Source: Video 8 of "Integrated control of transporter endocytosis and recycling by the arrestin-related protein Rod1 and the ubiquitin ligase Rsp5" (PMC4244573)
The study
The authors use live imaging in a microfluidics device to follow Jen1, a monocarboxylate transporter, and test how the presence of glucose controls where it goes in the cell.

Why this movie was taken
It follows Jen1 through a short pulse of glucose. Lactate-grown wild-type cells and vps52Δ cells (lacking a subunit of the VFT/GARP complex, which acts in fusion of endosome-derived vesicles with the trans-Golgi network, TGN) are filmed together in one chamber. Both express Jen1-GFP (green); only wild-type cells also express Sec7-mCherry (red, TGN marker). White asterisks in the first frame mark wild-type cells. Panels, left to right: Jen1-GFP, Sec7-mCh, merge, DIC, each with a smaller view beside it above the label. White arrows in the merge are added by the authors. Glucose is given for 10 min, then removed (back to lactate) for 20 min. Medium and time are printed: first frame LACTATE 0 min, last LACTATE 15 min; whether the clock restarts at medium changes is unsure. No scale bar is visible.

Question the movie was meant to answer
Where is Jen1-GFP before, during and after the glucose pulse, relative to the Sec7 marker, and does this differ between wild-type and vps52Δ cells?

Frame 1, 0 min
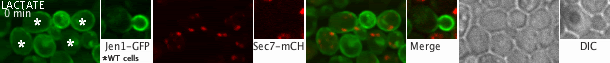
These budding yeast live on lactate, which Jen1, a proton-coupled monocarboxylate transporter, imports across the plasma membrane. Glucose makes Jen1 dispensable; in other work, it triggers Jen1 ubiquitylation by Rsp5 with the arrestin-like adaptor Rod1, and Jen1 is endocytosed and degraded in the vacuole. An internalized transporter could go through endosomes straight to the vacuole, or first travel back to the TGN, where it might be sent on for degradation or returned to the surface. Vesicles from endosomes need the GARP complex to fuse with the TGN, and GARP mutants fail to recycle the surface SNARE Snc1 (PMC10094427), so vps52Δ cells test that route. A brief glucose pulse asks where Jen1 goes and whether it can come back once the signal is gone.

At this moment, still on lactate, the cells keep much of their Jen1 at the surface: Jen1-GFP outlines both genotypes, though very unequally. The strongest rim belongs to the smaller of the two separately shown vps52Δ cells, which is joined to its larger, nearly rimless partner and is probably its bud. The small vps52Δ cell in the main group also has a strong rim and some internal Jen1, possibly transporter in transit, though expression clearly varies between cells. The asterisked wild-type cells carry scattered Sec7-mCherry puncta, the dispersed TGN cisternae typical of this yeast, with no clear Jen1 concentrated on them. The unmarked vps52Δ cells lack Sec7 signal because they do not express the marker, not because they lack a TGN.

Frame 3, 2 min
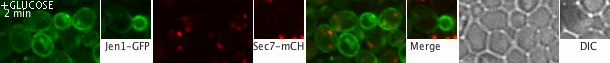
Glucose has now reached the cells, but at the printed 2 min both genotypes still hold much of their Jen1 at the plasma membrane. Such a lag fits a signal that must first lead to ubiquitylation before Jen1 can be gathered into endocytic sites. Rod1 is only part of that step: in other movies of this study, cells lacking Rod1 still internalize Jen1, but several minutes later. Internalization may be starting: one wild-type cell shows faint Jen1 patches just inside its rim, and the larger vps52Δ cell of the main group has a somewhat brighter interior. The strongest rim, on the small separately shown vps52Δ cell, is already down by about a third. The small main-group vps52Δ cell dims both at its rim and inside. The patches could be early endosomes, but the vps52Δ cells already held some internal Jen1 on lactate, and a focus shift, evident in DIC, could alter both rim and interior.

The Sec7 puncta have changed position and number, as expected for mobile TGN cisternae that continually mature and turn over. Jen1 does not yet clearly concentrate on them, so neither arrival at the TGN nor a GARP-dependent difference is established.

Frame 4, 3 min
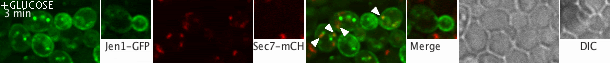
Wild-type cells are now gathering Jen1 into discrete internal compartments. Between the printed 2 and 3 min, bright Jen1-GFP puncta appear inside several cells, a sharper change than the vague patches at 2 min and hard to attribute to focus alone. This fits endocytosis getting under way once Jen1 has been ubiquitylated. Rims persist, so much of the transporter remains at the surface.

The puncta are not all alike. The brightest lack Sec7 and are probably endosomes. At sites the authors arrow, weaker Jen1 signal abuts or overlaps Sec7, including one elongated structure with Jen1 at one end and Sec7 at the other. About half of the Sec7 puncta now sit on a local peak of Jen1, against about a tenth at 2 min. Some internalized Jen1 may therefore already be reaching the TGN, although one neighbouring cell showed mixed signal at 2 min, and nearby endosomes could look the same at this resolution.

The vps52Δ cells also keep surface Jen1, and the larger one in the main group shows small new internal puncta. Without Sec7-mCherry in them, their TGN delivery cannot be judged directly.

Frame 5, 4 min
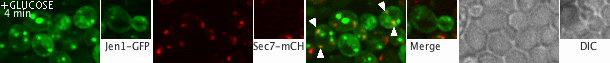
Wild-type cells continue to move Jen1 inward, and the transporter now collects in larger, brighter compartments while their rims weaken. The oval wild-type cell holds an especially large Jen1 body without Sec7, probably a swollen or clustered endosome; elsewhere in this study, internalized Jen1 co-localizes with the endosomal marker Vps17. Another cell gains a bright Sec7-free punctum where none was evident in the previous frame, so endosomal loading seems to be outpacing any delivery to the TGN.

Jen1 still meets Sec7. At the authors' arrows, Jen1 and Sec7 partly overlap or sit side by side within a single, now brighter structure, but only about a third of Sec7 puncta carry a Jen1 peak, no more than at 3 min. Some internalized Jen1 probably reaches the TGN, although an endosome touching a TGN cisterna could look the same. Sec7 puncta are sharper across the field, probably partly from focus, which would make overlap easier to see.

The small Sec7-negative vps52Δ cell of the main group changes from a rim with diffuse signal to irregular internal patches, losing over half its rim contrast, and its larger mutant neighbour gains bright puncta. Endocytosis therefore seems able to proceed without GARP; any block would lie later, at fusion with the TGN.

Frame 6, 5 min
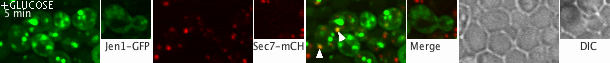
Wild-type cells keep moving Jen1 from the surface into endosomes: the Sec7-free compartments are now brighter and more numerous, while rims fade further. The large Jen1 body of the oval cell has become elongated, probably because neighbouring endosomes clustered or fused.

The best evidence yet for Jen1 at the TGN comes from the same cell. Close to that body, where a Sec7 punctum had little Jen1 in the previous frame, an arrowed punctum now carries both signals almost fully superimposed. A cisterna may have received Jen1 from endosomes, although one image per printed minute cannot prove it is the same cisterna, and an endosome lying over it remains possible. In the adjacent wild-type cell, one mixed structure arrowed at 4 min has dimmed to a diffuse trace, but the second arrowed punctum stays in place with both signals. Jen1-positive TGN elements therefore seem to last for varying times, as expected if cisternae mature and pass cargo on at different moments.

The vps52Δ cells internalize Jen1 too. Both in the main group now hold several bright puncta, nearly as bright as those of wild type, so endosomal loading does not need GARP. The small separately shown vps52Δ cell has lost about three-quarters of its rim contrast and carries two small puncta, while its larger partner shows mostly diffuse internal signal.

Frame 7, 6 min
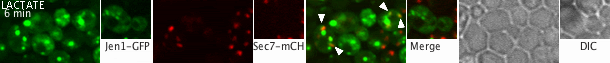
The medium is back to lactate, but wild-type cells still hold much of their Jen1 in endosomes, and the plasma membrane shows no clear recovery. This is expected: in another movie of this study, Rod1-GFP leaves its glucose-induced puncta within about a minute of glucose removal, so new Rod1-dependent ubiquitylation probably stops soon, but transporter already inside must still be sorted.

Jen1 continues to meet the TGN, with four arrowed sites against two at 5 min, and Jen1 enriched at Sec7 puncta about as clearly as at 3 min. In the oval cell the fully mixed punctum is gone, consistent with a transient carrier or cisterna, or loss of focus. In its wild-type neighbour, a Sec7 structure with Jen1 along one edge now abuts a bright Jen1 endosome, while another Jen1-rich punctum carries a trace of Sec7. This could be endosome-to-TGN transfer, though contact alone would look similar. The oval cell's Jen1 body has become compact and rounder, so its elongation was probably temporary clustering.

The larger separately shown vps52Δ cell now condenses its internal Jen1 into a first group of small puncta; its smaller partner has only a faint rim.

The five glucose frames match the stated 10-min pulse if each printed minute is about two real ones. Jen1 puncta rise halfway by about 7 min in this study's continuous-glucose movie, against printed 3–4 min here, which supports that scale.

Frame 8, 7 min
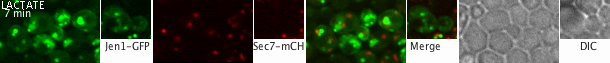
Wild-type cells remain in the sorting phase: back in lactate, they still hold most of their bright Jen1 in endosomes, with no convincing return to the surface in the larger cells. Any recycling after the signal ended is therefore slower than this interval, or too small to see.

Jen1 and Sec7 now mostly sit side by side, and Jen1 is no longer clearly enriched at Sec7 puncta overall. In the wild-type cell beside the oval one, the Sec7 structure edged with Jen1 has given way to a nearly Jen1-free Sec7 punctum touching two Jen1 endosomes, and the Jen1-rich punctum with a trace of Sec7 is no longer recognizable. Jen1 may have left these TGN elements, or the cisternae may have been replaced; neither is proven. In the oval cell, the compact Jen1 body appears to have loosened into an irregular cluster, again suggesting grouped endosomes rather than one stable organelle, though focus may contribute. A second wild-type cell, on the far side of the small vps52Δ cell, now has the most compact large body.

The larger separately shown vps52Δ cell sharpens its internal Jen1 into a few distinct bright puncta, while its smaller partner keeps a faint rim. The bright puncta at their border lie beside Sec7, so they probably belong to a wild-type neighbour.

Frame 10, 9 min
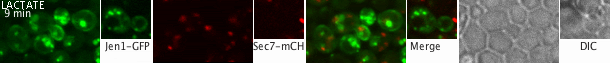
Wild-type cells may now be starting to return Jen1 to the surface. The wild-type cell on the far side of the small vps52Δ cell shows a slightly more distinct rim at 9 min, while its compact Jen1 body has shrunk. The small cell near the centre of the group gains a clear Jen1 outline around a Sec7 punctum; its membrane appears to flare into the oval wild-type cell, so it is probably that cell's bud. This would fit recycling, possibly through the TGN and toward the growing bud, once glucose no longer drives ubiquitylation. Recovery is uneven, however, and a focus change could sharpen rims while hiding endosomes. The oval cell itself shows no rim recovery, and its cluster has faded to rounded, diffuse signal. In the next wild-type cell, the bright endosomes beside Sec7 have also dimmed, so their Jen1 may have been dispersed, sent to the vacuole or lost from focus.

The larger separately shown vps52Δ cell instead gathers the puncta it formed at 6–7 min into a brighter row, without clear rim recovery. Without GARP, endosome-derived carriers probably cannot fuse efficiently with the TGN, trapping Jen1 upstream, though sharper focus may contribute. Its smaller partner keeps a rim, but at only about a quarter of its starting contrast.

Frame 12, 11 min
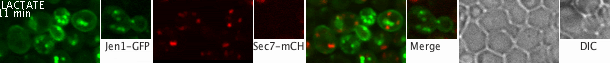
Wild-type cells look further along in returning Jen1 to the plasma membrane. In the cell with the compact Jen1 body, the rim stays distinct and becomes more continuous, while the body stretches at 10 min and is partly divided by 11. Nearby Sec7 puncta remain largely free of Jen1, so any passage through the TGN is probably brief or carries little Jen1 at a time. Another wild-type cell loses its small internal Jen1 puncta and keeps a faint outline. The small central cell, the probable bud, strengthens its rim most and shows a Jen1 punctum inside, then one at the periphery, perhaps a moving endosome. These paired changes fit recycling, although vacuolar delivery or focus could also remove endosomes from view. The oval cell is a warning: its rim has not returned, its last bright punctum fades by 11 min, and it keeps a diffuse round body that could be a vacuole receiving Jen1 or endosomes out of focus.

The larger separately shown vps52Δ cell still lacks clear rim recovery. Its row of puncta has broken up into dimmer, scattered ones, so the row was not a stable compartment, but Jen1 remains internal, consistent with impaired return without GARP. Its smaller partner keeps only the weak rim left after glucose.

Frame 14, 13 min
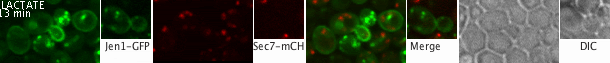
Wild-type cells continue to shift Jen1 from endosomes to the surface. In the cell with the large Jen1 body, that body shrinks stepwise from a two-lobed structure to a single small punctum while the rim stays continuous. A wild-type neighbour shows a cleaner outline with almost no internal puncta. Loss from endosomes alongside lasting rims favours recycling over degradation alone, although vacuolar delivery could take a share. Most Sec7 puncta remain poor in Jen1, but in one dim cell a diffuse Jen1 streak reaches a Sec7 punctum and slightly overlaps it, possibly a carrier meeting the TGN.

Two Sec7-negative cells in the main group, probably vps52Δ, keep bright internal clusters and weak rims, as expected if Jen1 cannot re-enter the TGN without GARP. The larger separately shown vps52Δ cell complicates this: its puncta dwindle to a couple and a faint rim is visible. Its Jen1 may leave endosomes by another route, such as to the vacuole, or its puncta may have left focus.

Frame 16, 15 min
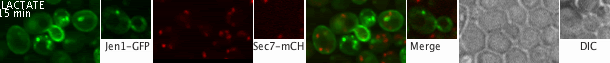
By the end of the lactate recovery, wild-type cells again carry much of their Jen1 at the plasma membrane. One outlines cleanly with almost no internal puncta, its rim contrast back to its starting level, and its Sec7 cisternae are Jen1-poor. The small central cell, probably the oval cell's bud, now has the brightest rim in the group, several times its contrast during glucose, as its inner punctum fades. Together with the earlier loss of endosomal Jen1, this fits recycling, perhaps favouring the bud because yeast secretion is directed there, though newly made Jen1 or focus could contribute.

Recovery is incomplete. The wild-type cell with the compact Jen1 body keeps a rim near its starting strength, and the body spreads into lobes at 14 min and compacts again by 15 without regaining its former size. A bright Sec7 structure appears there briefly without matching Jen1. The oval cell has little rim and only its diffuse round body, so part of its Jen1 may have gone to the vacuole.

The vps52Δ cells in the main group still hold bright internal clusters with rims at roughly half their starting contrast, consistent with impaired endosome-to-TGN return. The smaller separately shown vps52Δ cell has a visible rim, but at only about a quarter of its starting contrast, and its larger partner keeps one bright punctum. GARP loss therefore does not abolish surface Jen1, but recovery looks weaker; retention, new synthesis, another route or focus could explain the rim that remains.

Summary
Yeast growing on lactate keep Jen1 at the plasma membrane to import it. Glucose makes Jen1 dispensable; other work shows ubiquitylation by Rsp5 with Rod1, but in this study's other movies internalization without Rod1 is only delayed. At 0 min Jen1 outlines both genotypes. After a short lag, wild-type cells gather it into puncta (3 min) and larger Sec7-free compartments, probably endosomes, as rims fade (4–5 min). Some Jen1 overlaps or abuts Sec7 at arrowed sites (3–6 min), suggesting passage through the TGN. vps52Δ cells fill with equally bright puncta by 5–7 min, so internalization does not need GARP.

Once lactate returns (6 min), wild-type cells hold Jen1 inside for a while, as transporter already internalized must still be sorted. Rims become clearer from about 9 min. By 15 min one wild-type cell has a clean outline, a probable bud has the brightest rim, and another cell keeps a shrunken internal body; the oval cell shows little recovery. The main-group vps52Δ cells keep bright clusters to the end. Printed minutes probably each represent about two real ones: puncta rise halfway by about 7 min in the continuous-glucose movie and at printed 3–4 min here.

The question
The movie answers it partly. Before glucose (0 min), Jen1 is mainly at the surface and apart from Sec7. During glucose (3–5 min), wild-type Jen1 lies mostly in Sec7-free compartments. About half of Sec7 puncta carry a Jen1 peak at 3 min and a third at 4–6 min, just after removal; from 7 min the enrichment is no longer clear, and it is absent by 11–15 min. Sec7 marks only part of the TGN: an earlier sub-compartment receives endocytic cargo (PMC10361720), so Sec7-free Jen1 need not all be endosomal.

Two wild-type cells regain about three-quarters or more of their starting rim contrast by 15 min, whereas three vps52Δ cells stand at about one-fifth to three-fifths. With the retained clusters, this supports GARP-dependent return through the TGN. The smaller separate vps52Δ cell does have a visible rim, but at only about a quarter of its starting contrast. Without Sec7 in the mutant, its missing TGN arrival cannot be seen. Few cells, one poorly recovering wild-type cell, focus shifts and possible new synthesis limit the conclusion.

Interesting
First, at least one vps52Δ cell already holds internal Jen1 on lactate (0 min). Jen1 may cycle continually without glucose, with return slowed when GARP is lost. Confidence is low, because expression varies and a dim wild-type cell also shows an internal patch at 1 min. Counting internal Jen1 in many lactate-grown cells, with and without *ROD1*, would test this.

Second, large Jen1 bodies are probably clusters of endosomes. The oval cell's body elongates, compacts and loosens (4–7 min) and ends as diffuse signal without a rim. The body in the other wild-type cell shrinks to about a quarter of its bright area (6–15 min) while its rim returns. One may have gone to the vacuole and the other been recycled; I am moderately sure of the shapes, less of the fates, as focus also shifts. Fast three-dimensional imaging with endosome and vacuole markers would help.

Third, the larger separately shown vps52Δ cell forms puncta only after glucose removal (6–7 min), gathers them in a row (9 min), then loses all but one by 15 min without strong rim recovery. Trapped Jen1 may be diverted to the vacuole or leave by a GARP-independent route. Confidence is low. Pulse-labelled Jen1, a vacuole dye and a vacuolar-protease mutant could separate degradation, recycling and new synthesis.

